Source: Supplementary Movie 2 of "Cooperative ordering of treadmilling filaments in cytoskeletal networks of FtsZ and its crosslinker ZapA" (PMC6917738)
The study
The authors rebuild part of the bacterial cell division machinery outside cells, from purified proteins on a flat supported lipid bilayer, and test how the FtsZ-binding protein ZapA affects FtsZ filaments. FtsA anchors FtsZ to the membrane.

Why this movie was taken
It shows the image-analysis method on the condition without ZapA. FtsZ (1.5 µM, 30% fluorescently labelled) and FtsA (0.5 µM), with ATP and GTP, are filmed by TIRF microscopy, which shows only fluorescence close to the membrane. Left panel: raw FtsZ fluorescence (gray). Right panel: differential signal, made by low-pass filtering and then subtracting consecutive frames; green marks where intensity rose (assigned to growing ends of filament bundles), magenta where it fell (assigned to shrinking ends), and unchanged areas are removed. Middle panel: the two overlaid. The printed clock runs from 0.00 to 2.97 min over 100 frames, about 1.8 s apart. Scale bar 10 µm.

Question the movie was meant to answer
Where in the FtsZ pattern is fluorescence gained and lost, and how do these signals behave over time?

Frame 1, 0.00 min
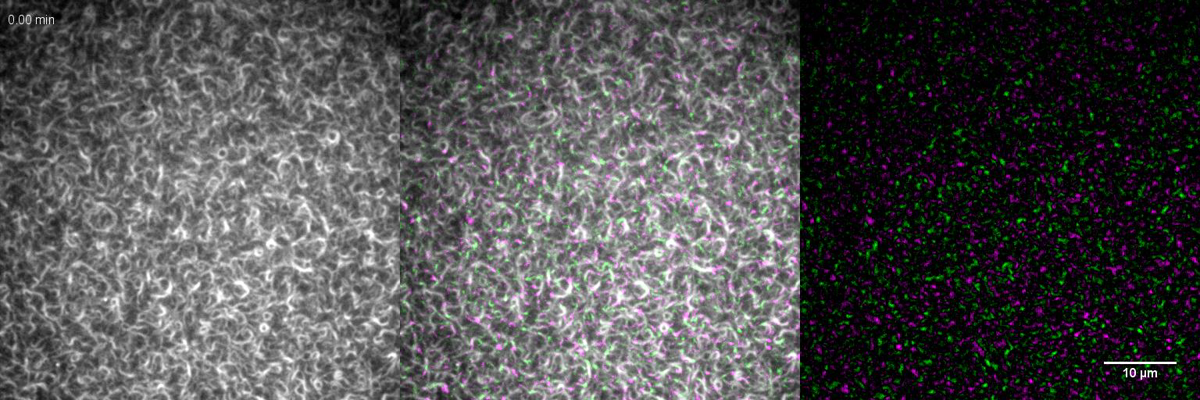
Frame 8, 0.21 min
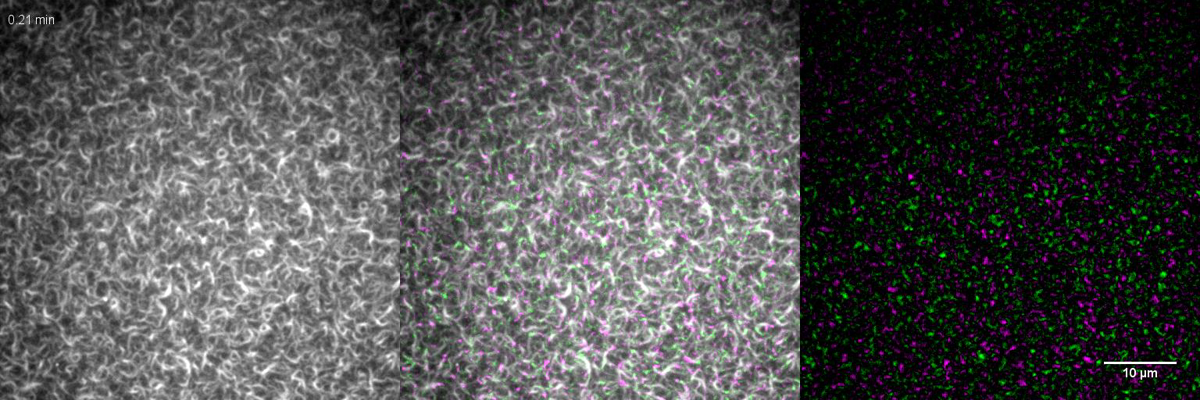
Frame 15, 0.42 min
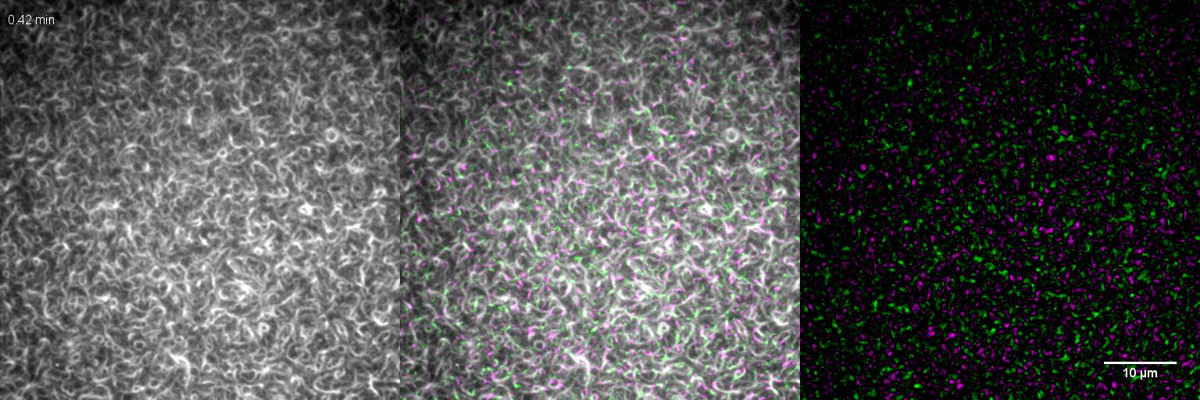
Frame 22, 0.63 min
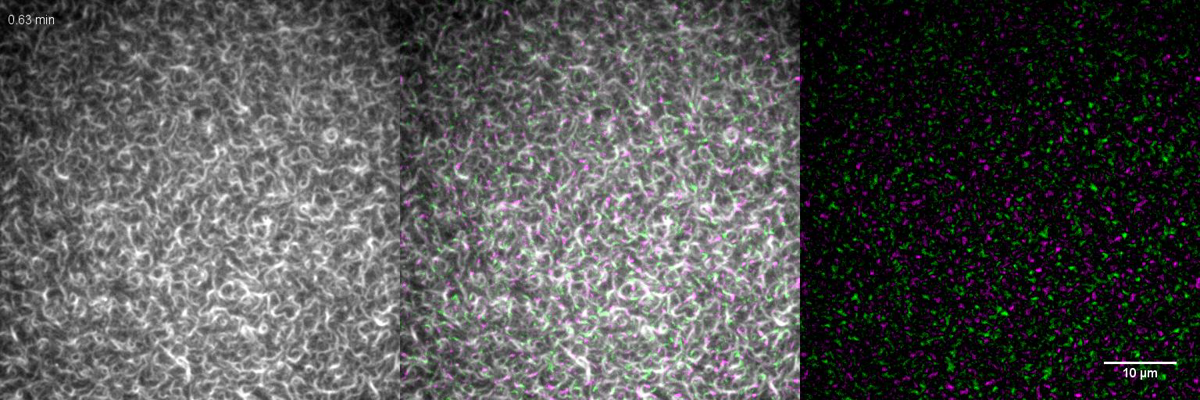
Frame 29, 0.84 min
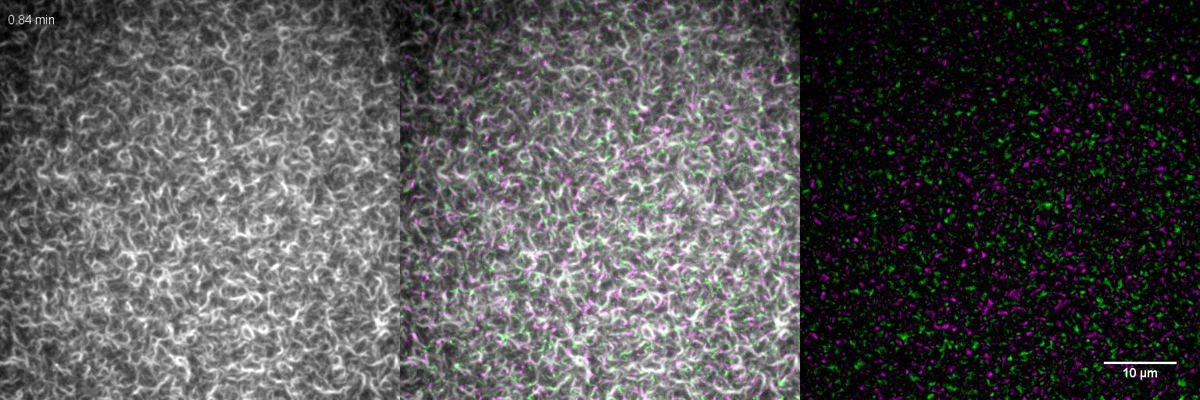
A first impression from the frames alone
FtsZ rings carry their brightness mainly in one rotational sense. My notes record that about 70% of some 210 ring-like sites lasting at least 18 s carry brighter stretches round counter-clockwise as displayed, while the field has no common direction of travel. The contact sheets show the rings but are too sparse to re-derive the rotation. Known treadmilling along handed, polar filaments would produce this, and symmetric bending or random lateral shuffling would not. Published assays report clockwise rotation, so a mirrored image is the simplest explanation of the displayed sense. The roughly 30% that go the other way are unexplained: they could be tracking noise or filaments of opposite polarity or facing.

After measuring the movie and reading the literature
FtsZ rings mostly turn one way
In this film of bacterial division filaments on a flat membrane, brightness runs counter-clockwise around 253 of 400 small ring-like sites (35 of the 40 clearest), a known handedness of FtsZ that is displayed here in the opposite sense to the clockwise rotation other papers report.

FtsZ filaments grow at one end and shrink at the other, so a curved filament on a flat membrane seems to run along an arc. If filaments are all anchored the same way up, the arcs should bend one way. The first reader reported that about 70% of rings carry brightness counter-clockwise.

Two tests that the full interpretation needs could not be run: a GTPase-deficient control, to show that treadmilling is the cause, and an asymmetric target, to fix the true sense. The FRAP movie, which has a physical time arrow, was sampled too fast to score.

The observation itself is confirmed. I sampled each ring-like site round its circumference over time and scored the movement of brightness; synthetic arcs gave the right sign. Of 400 separate sites, 253 ran counter-clockwise. The share was 37% in the mirrored movie, 38.5% in the reversed one and 50% after shuffling. Clearer rings were more uniform: 81 of 115, then 35 of 40. Without a ring detector, 68% of 686 growth tracks turned left. Movie 1's FtsZ-only half repeats it, 58-71% in five segments.

The bias has limits. It fades in larger rings (53.5% at 7-8 pixels), is absent in poorly formed rings of 5-6 pixels (50%), and is weaker in the last third (56%). The unexplained 30% is thus largely a matter of ring quality, though a few convincing clockwise sites remain.

One-handed circulation excludes symmetric shuffling and fits polar, curved treadmilling filaments; that cause is taken from earlier work, where a GTPase-deficient variant is static. The displayed sense is opposite to print. The same laboratory reports a heavy clockwise bias, others report clockwise vortices, and Fig. 4b draws a clockwise arrow on one ring. A mirrored image is likeliest but unproven. Time reversal is unlikely, because Movie 1 shows the same sense while its network matures forwards.

The paper illustrates directed circulation, but I found no count or discussion of handedness in its text, Figs. 1 and 3-5, or the word-searched supplements. The phenomenon is already known.

One lead remains. With ZapA, Movie 3 tracks split evenly (50.3% of 766) and ring-like sites lose the bias. Against this, Movie 6 tracks, also with ZapA, still turn left slightly. ZapA straightens bundles, so weaker handedness would be expected. A hint of reversal rests on gaps between bundles and should not be leaned on.

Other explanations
1. True CCW rotation in this preparation: about 15-20%. N-terminal anchoring is known to reverse rotation, but FtsA is the usual anchor here.
2. Time-reversed movies: would invert the sense; about 5%. Movie 1 shows CCW while its paired ZapA panel matures forwards. Not excluded for Movie 2 alone; Movie 4, which has a true time arrow, could not be scored.
3. Detector bias, drift or noise: under 2%, by mirrored, shuffled and random-site controls.
4. Symmetric bending or lateral shuffling: predicts equal senses; under 2%.
5. Minority rings are filaments of opposite facing (about 10%), or gaps rimmed by surrounding bundles that read in the opposite sense (about 15%); both inferred and untested.

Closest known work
Nearest: PMC10709145 (passages opened), same laboratory, FtsZ with FtsA: single-filament trajectories 'heavily biased in the clockwise direction' and chiral rotating rings at 1.25-1.50 uM FtsZ. Same: biased circulation on circles of about 1 um. Differs: opposite displayed sense. Left as new: only a count in this movie, and the tentative ZapA comparison.
PMC5979038 (opened): FtsZ-YFP-mts vortices consistently clockwise, N-terminal anchor counter-clockwise, GTPase-deficient variant static; no FtsA in those assays.
PMC6016244 (opened): clockwise vortices with FtsZ on low-density ZipA.
PMC9098913, PMC7527988, PMC7320174 (searched inside): no match for the rotation words.
PMC12754632 (abstract only): cites earlier work that ZapA straightens FtsZ bundles.

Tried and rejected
Drift and repeated frames; random sites; mirrored, reversed and shuffled data (the shuffled track control yielded no usable tracks and crashed, so shuffling was tested on rings only); window, lag, radius and ring-score choices; field position and time; FRAP movie as a physical time arrow (bleached spot recovers 0.31 to 1.08, but ring motion is too small per frame to score); radius- and quality-matched comparison with ZapA; larger rings and slower lags with ZapA. Not possible: GTPase-deficient control, handedness target, blind human scoring.

